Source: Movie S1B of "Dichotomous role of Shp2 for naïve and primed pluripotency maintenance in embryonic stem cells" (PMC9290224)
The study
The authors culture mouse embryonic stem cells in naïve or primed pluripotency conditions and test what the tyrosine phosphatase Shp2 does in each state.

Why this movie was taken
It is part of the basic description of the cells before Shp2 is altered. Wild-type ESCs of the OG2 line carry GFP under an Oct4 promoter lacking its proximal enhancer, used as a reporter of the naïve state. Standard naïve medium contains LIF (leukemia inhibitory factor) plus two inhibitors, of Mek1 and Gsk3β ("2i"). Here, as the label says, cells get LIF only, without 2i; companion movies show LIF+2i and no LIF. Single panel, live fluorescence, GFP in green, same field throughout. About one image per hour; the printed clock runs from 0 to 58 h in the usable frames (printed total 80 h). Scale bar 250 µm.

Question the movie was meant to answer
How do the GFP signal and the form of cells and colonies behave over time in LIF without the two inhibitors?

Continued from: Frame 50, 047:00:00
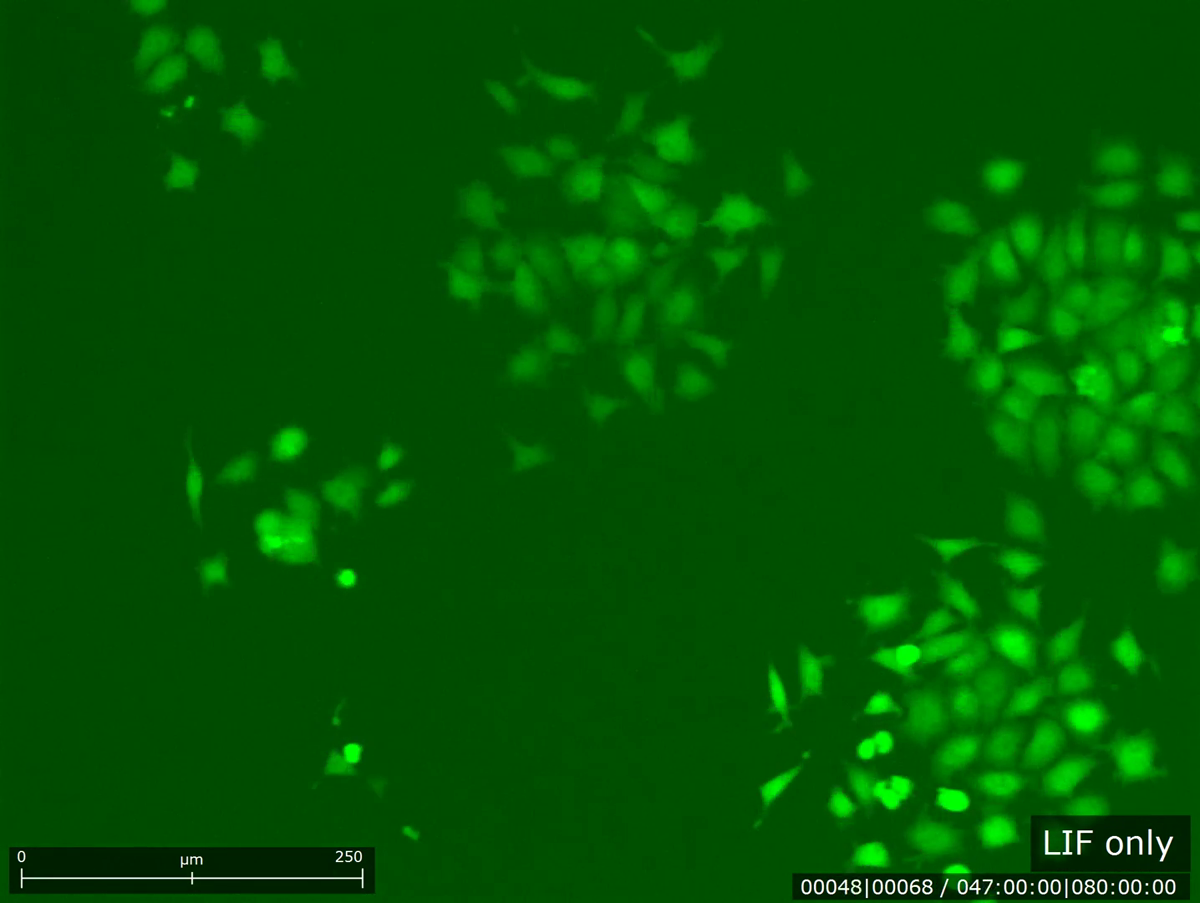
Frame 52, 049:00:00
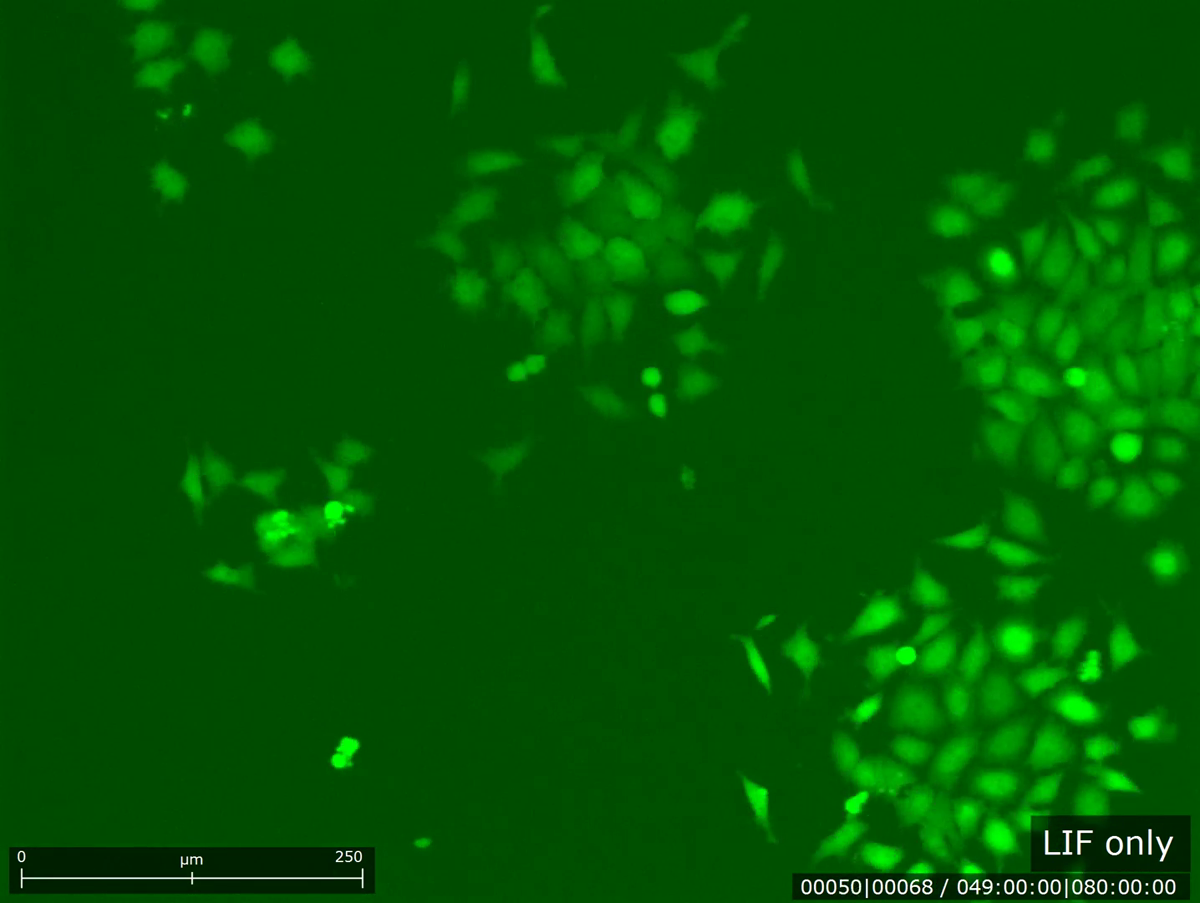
The ESCs keep dividing, but more cells are now being lost, most obviously around the lower left group. There the ball left by the ragged cell vanishes after 48 h, probably detached. A flat cell beside the core is replaced by a bright, lobed body, and the core gains similar lobes. The travelling cell has collapsed into bright clumps. This fits apoptotic blebbing, though GFP alone cannot identify the death pathway. The rightmost colony's ragged body has shrunk to a small ball that persists, so respreading now looks unlikely.

Meanwhile, most ball pairs along the lower right colony's left edge flatten by 48 h. An angular right edge cell rounds into a ball about 22 µm wide at 48 h and is apparently replaced by smaller daughters at 49 h. Two daughter-like pairs appear at the central colony's lower edge by 49 h, only hours after other pairs elsewhere in that colony, so its divisions are no longer confined to one patch at a time.

Spindle-shaped cells still leave the central colony. Intact cells stay GFP-positive, and the field's summed GFP is now about 2.5 times its 23 h level, so many cells must still be making it. Neither dispersal nor this scattered death marks visible reporter loss.

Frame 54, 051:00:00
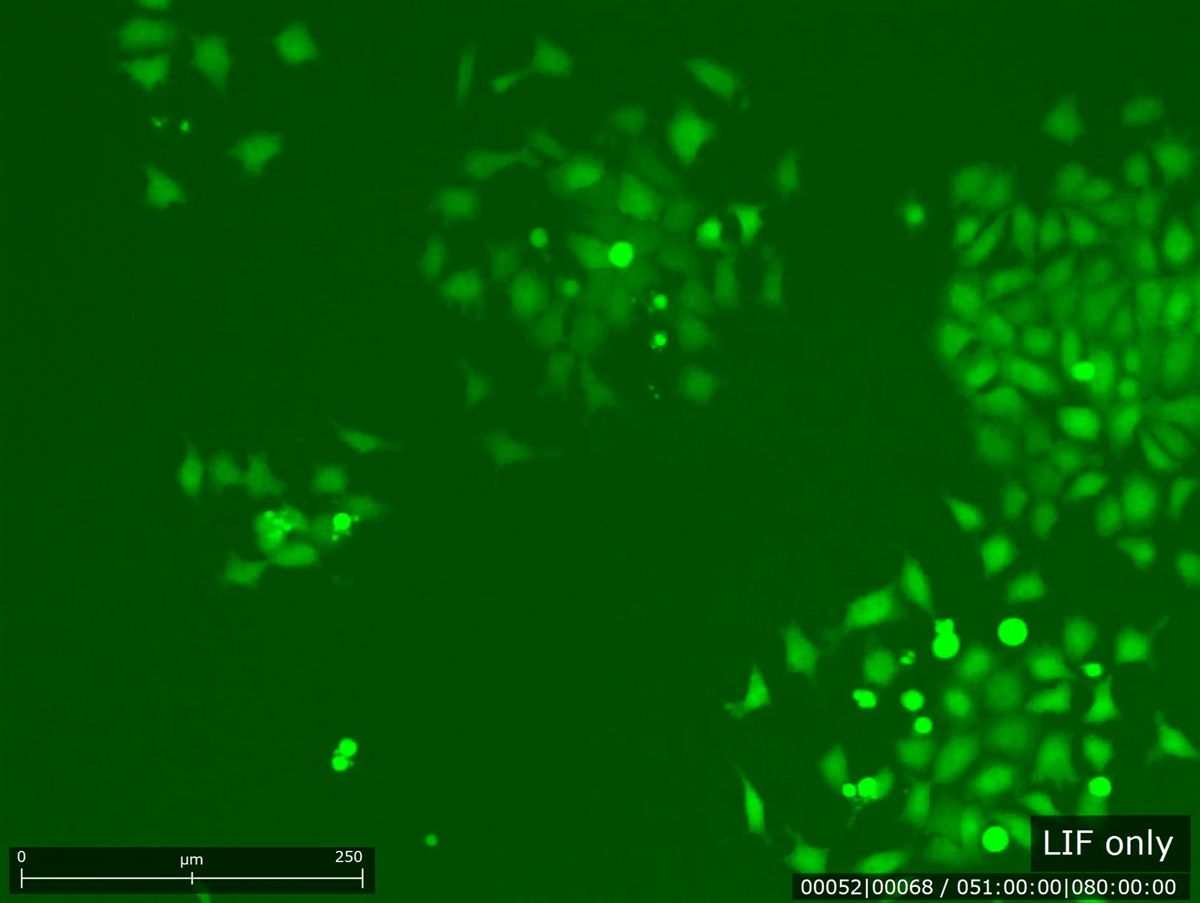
The ESCs are still dividing, but cell death now takes hold in the lower right colony. Its ball from 49 h stays round at 50 h, and by 51 h only small fragments lie there. On its left flank, a bright lobed body and its granular neighbour become a lobed clump, then balls amid fragments, and a gap opens. This probably reflects apoptosis; stress from culture or imaging could contribute. Other new balls, including a smooth one about 22 µm across that rounded over two hours, may be mitotic.

Division is clearer elsewhere in that colony: a bright cell becomes two balls by 50 h that respread by 51 h. The rightmost colony's two edge pairs do likewise, except that one small, round cell now lies outside the margin.

In the central colony, the right-hand pair I called daughter-like has broken into fragments, so those cells died, perhaps just after cleavage; the left pair probably flattened.

GFP persists in intact cells, so loss of cells still precedes visible reporter loss.

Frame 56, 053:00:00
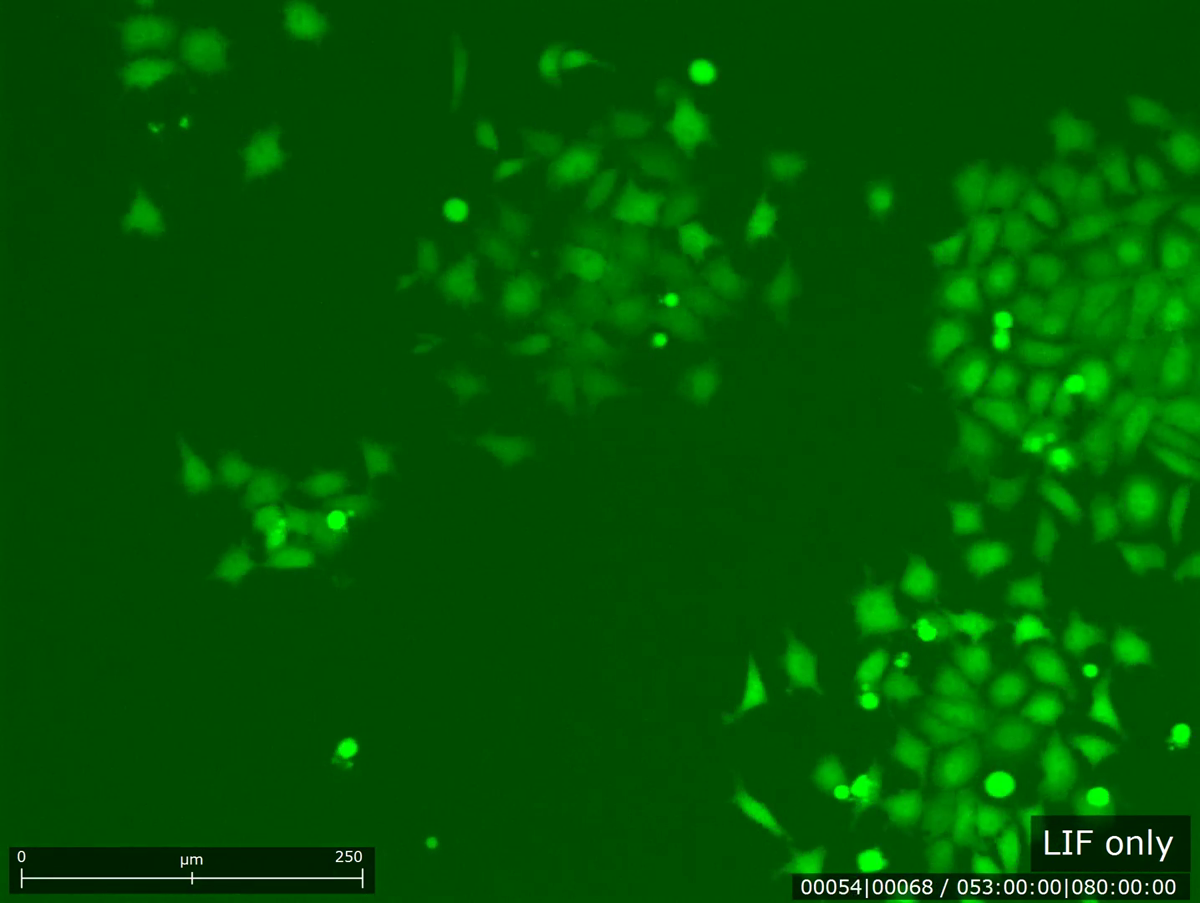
The dispersed ESCs are still cycling. Spread and elongated cells at the central colony's upper margin round up and divide, so leaving the colony does not mean leaving the cycle. Two cells there become balls at 52 h and are replaced by separate, pointed daughters by 53 h, when two neighbours have rounded in turn.

In the lower right colony, the smooth ball about 22 µm across gives way to two angular cells by 52 h, confirming probable mitosis. A nearby pair of smaller balls also flattens, and an interior cell rounds within the hour to 53 h.

Death continues alongside division. A spread cell at the lower right colony's far edge shrinks to a bright, lobed body within an hour and then to a ball amid fragments. In the rightmost colony, a ragged cell becomes a bright lobed clump, while a separate oval cell forms a smooth daughter-like pair. Apoptosis is probable, but its trigger is unknown.

Intact cells stay GFP-positive, with no colony-wide loss.

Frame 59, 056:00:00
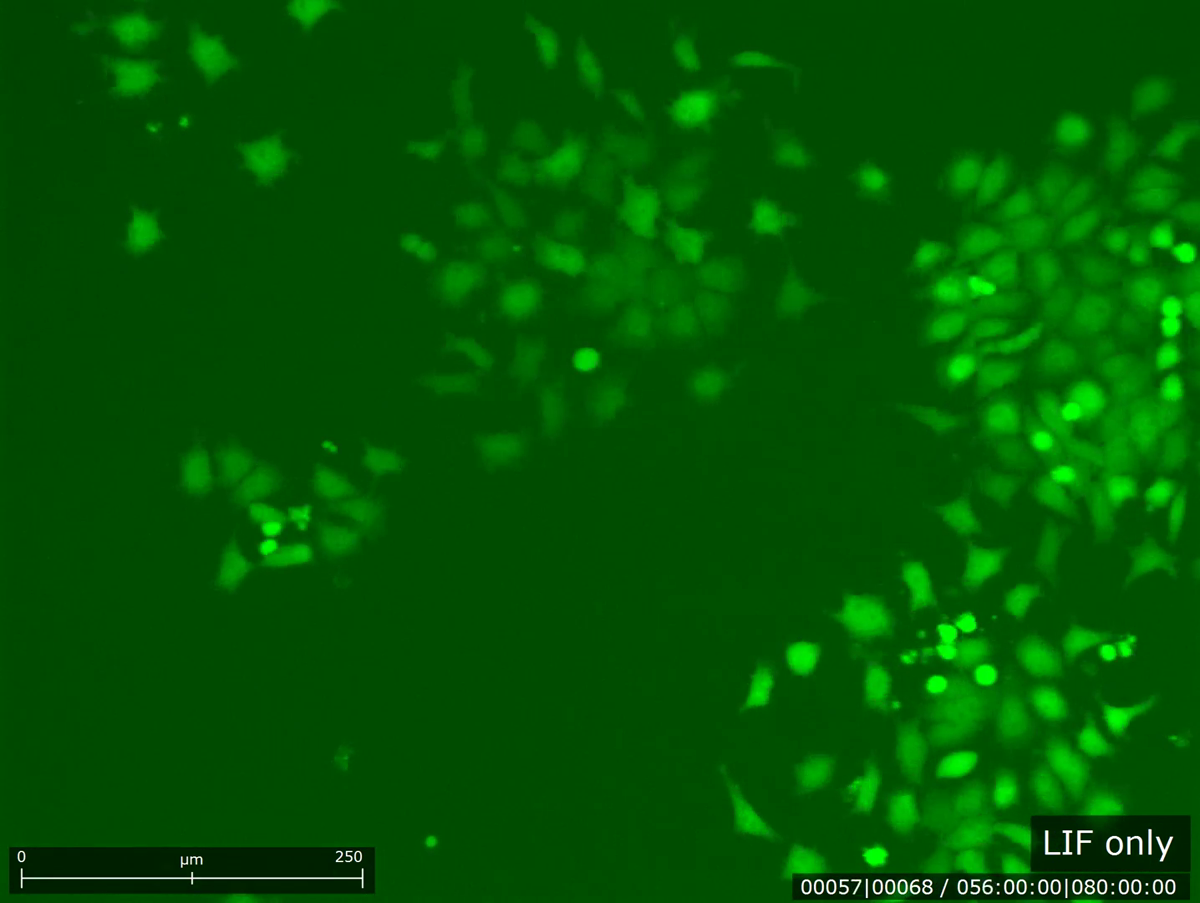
The ESCs keep dividing, but death thins the lower right colony, so cycling no longer translates simply into growth. At its upper margin, a spread cell contracts into a lobed body by 54 h and then joins a cluster of balls and fragments. An interior cell becomes a lobed clump, leaving a ball, and an edge cell breaks up by 55 h. This again fits apoptosis. Dead cells then detach: the travelling cell's remains and a body at the far edge fade to faint debris by 55 h and 56 h respectively.

Mitosis continues alongside. That colony's large ball yields two flat cells by 54 h, while the central colony's uppermost ball leaves pointed daughters about 50 µm apart by 56 h. The rightmost colony's pair flattens, and new balls, some paired, cluster at its far side, probably a fresh division patch. The lower left core's two small balls could be daughters or apoptotic bodies.

Intact cells retain GFP, but the central colony is dimming. Flatter cells would only spread the same GFP thinner, yet its summed GFP has stopped rising since about 49 h while it keeps spreading and dividing. Its cells are therefore probably making less of the reporter, although some cell loss contributes. The rightmost colony, lit in the same way, holds its brightness as it grows, which argues against bleaching.

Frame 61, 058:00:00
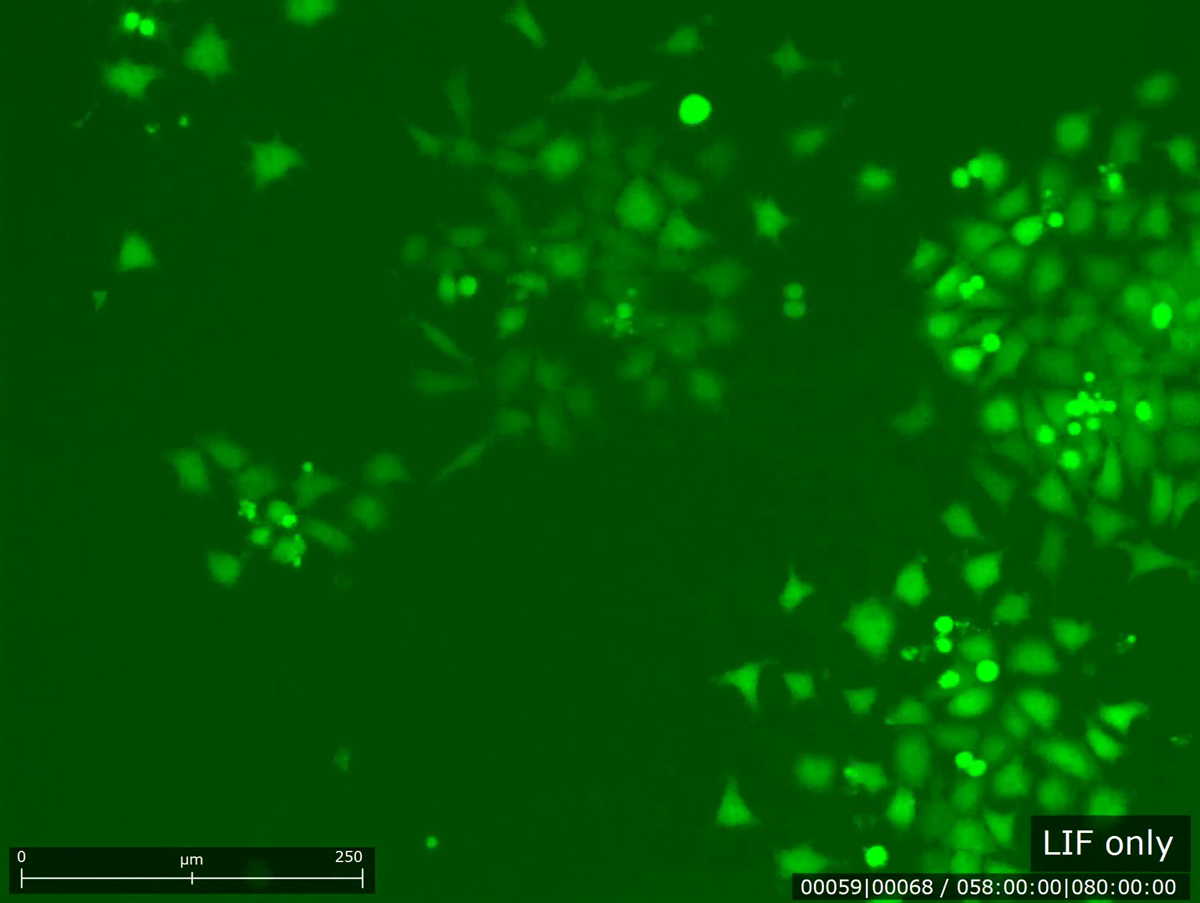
The ESCs still divide quickly, but death now also reaches deeper parts of the rightmost and central colonies. In the rightmost colony, a large bright interior cell and a neighbouring ball give way to a lobed cluster by 57 h and many small balls by 58 h, fitting apoptosis. The central interior gains a ball amid fragments. The lower left core's small balls become ragged clumps, now favouring death over division.

Mitosis continues in every group except the lower left one, where none is clear. A solitary spread cell beside the central colony becomes a ball pair within an hour, while the upper left group's topmost cell compacts and then splits. In the lower right colony, a flat cell rounds by 57 h and is replaced by flat cells by 58 h. Most balls at the rightmost colony's far side flatten, supporting a division patch.

After 58 h on LIF alone, visible intact cells remain GFP-positive, yet colonies are flat and dispersing. The rightmost colony keeps its brightness as it expands, so reporter activity is compatible with loss of compact form. The central colony has spread by about 20% since 49 h with no gain in summed GFP, so its reporter output has probably fallen, and stable GFP could still hide shutdown in single cells.

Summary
Mouse ESCs balance LIF-Stat3 support for naïve pluripotency against Erk and Gsk3β activity, as known from other work; without 2i, those two brakes on the naïve state remain. At 0 h, five compact, strongly GFP-positive cells or small clusters were attached, and within hours they spread and probed the substrate with short-lived protrusions. By 14 h they had opened into flat, loose colonies. Division came in patches of near-synchronous rounding, cleavage and respreading, for example at 15–17, 24–33 and 35–42 h, with repeat rounds in a colony often about 10–15 h apart, close to the 11–14 h cycle reported in serum with LIF [PMC6541595]. Daughters did not compact into domes. From about 40 h, spindle-shaped and pointed cells increasingly left the central colony, probably by actin-driven migration with weak cadherin adhesion, and some still divided. After isolated losses at 29–32 h, cells increasingly shrank, blebbed and fragmented from about 45–49 h, probably by apoptosis, and by 58 h this had reached the inside of several colonies. Division continued. Visible intact cells kept GFP to the end; summed GFP rose about 2.5-fold between 23 and 49 h and then levelled off.

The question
In LIF alone, the naïve reporter stays detectable in all visible intact cells through 58 h, but form changes strongly: compact bodies (0 h) become flat colonies (23, 37 h), then loosen and disperse (47, 58 h). The companion movies help. With LIF+2i, most large colonies stay compact, brighter per area and still gain GFP at 58 h, although one opens into a flat sheet. Without LIF, cells flatten and scatter much as here, but summed GFP levels off by about 43 h and then falls. LIF alone thus keeps the reporter running longer than no LIF, but does not keep the compact form. The rise in summed GFP shows continued GFP production in many cells, so dimming up to about 49 h is mostly thinning. After that the central colony spreads by about 20% without gaining GFP, so its reporter output probably falls, while the rightmost colony holds its brightness. Stable GFP and invisible GFP-negative cells still limit this, and reporter retention is not proof of naïve identity.

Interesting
1. Neighbouring cells divide together, while colonies keep different schedules. In the upper left group, two sisters born at 25 h both divided by 41 h, and sister ESCs have matched cycles in other work [PMC6541595]. Shared ancestry is therefore the likely cause; local signalling remains possible. Lineage tracking with a FUCCI cell-cycle reporter, comparing sisters with unrelated neighbours, would separate them.

2. Death rises late while division continues. It could reflect elimination of cells leaving the naïve state, crowding, spent medium or light damage. Fragmenting cells are also common without LIF but scarcer with LIF+2i, so light alone is a weaker explanation, though compact colonies could hide dead cells. All three movies show a handling event at 24 h, perhaps a medium change, and none later, so spent medium stays possible. A live caspase-3 reporter, with medium changes, reduced illumination and caspase inhibition, would test this.

3. Colonies differ under one medium: the rightmost stays a comparatively close sheet and keeps gaining GFP, the central one disperses and stops gaining it, and the lower left keeps a compact core until its cells break up. Inherited differences in adhesion or pluripotency state could explain this, but five colonies make it tentative. In other work, flattened ESCs that have lost the ground state arise spontaneously without 2i, and a switch from E- to P-cadherin can produce that shape [PMC5216394]. Clonal tracking, a destabilised GFP, and staining for E-cadherin, Klf4 and phospho-Erk would test whether cohesion follows naïve state.

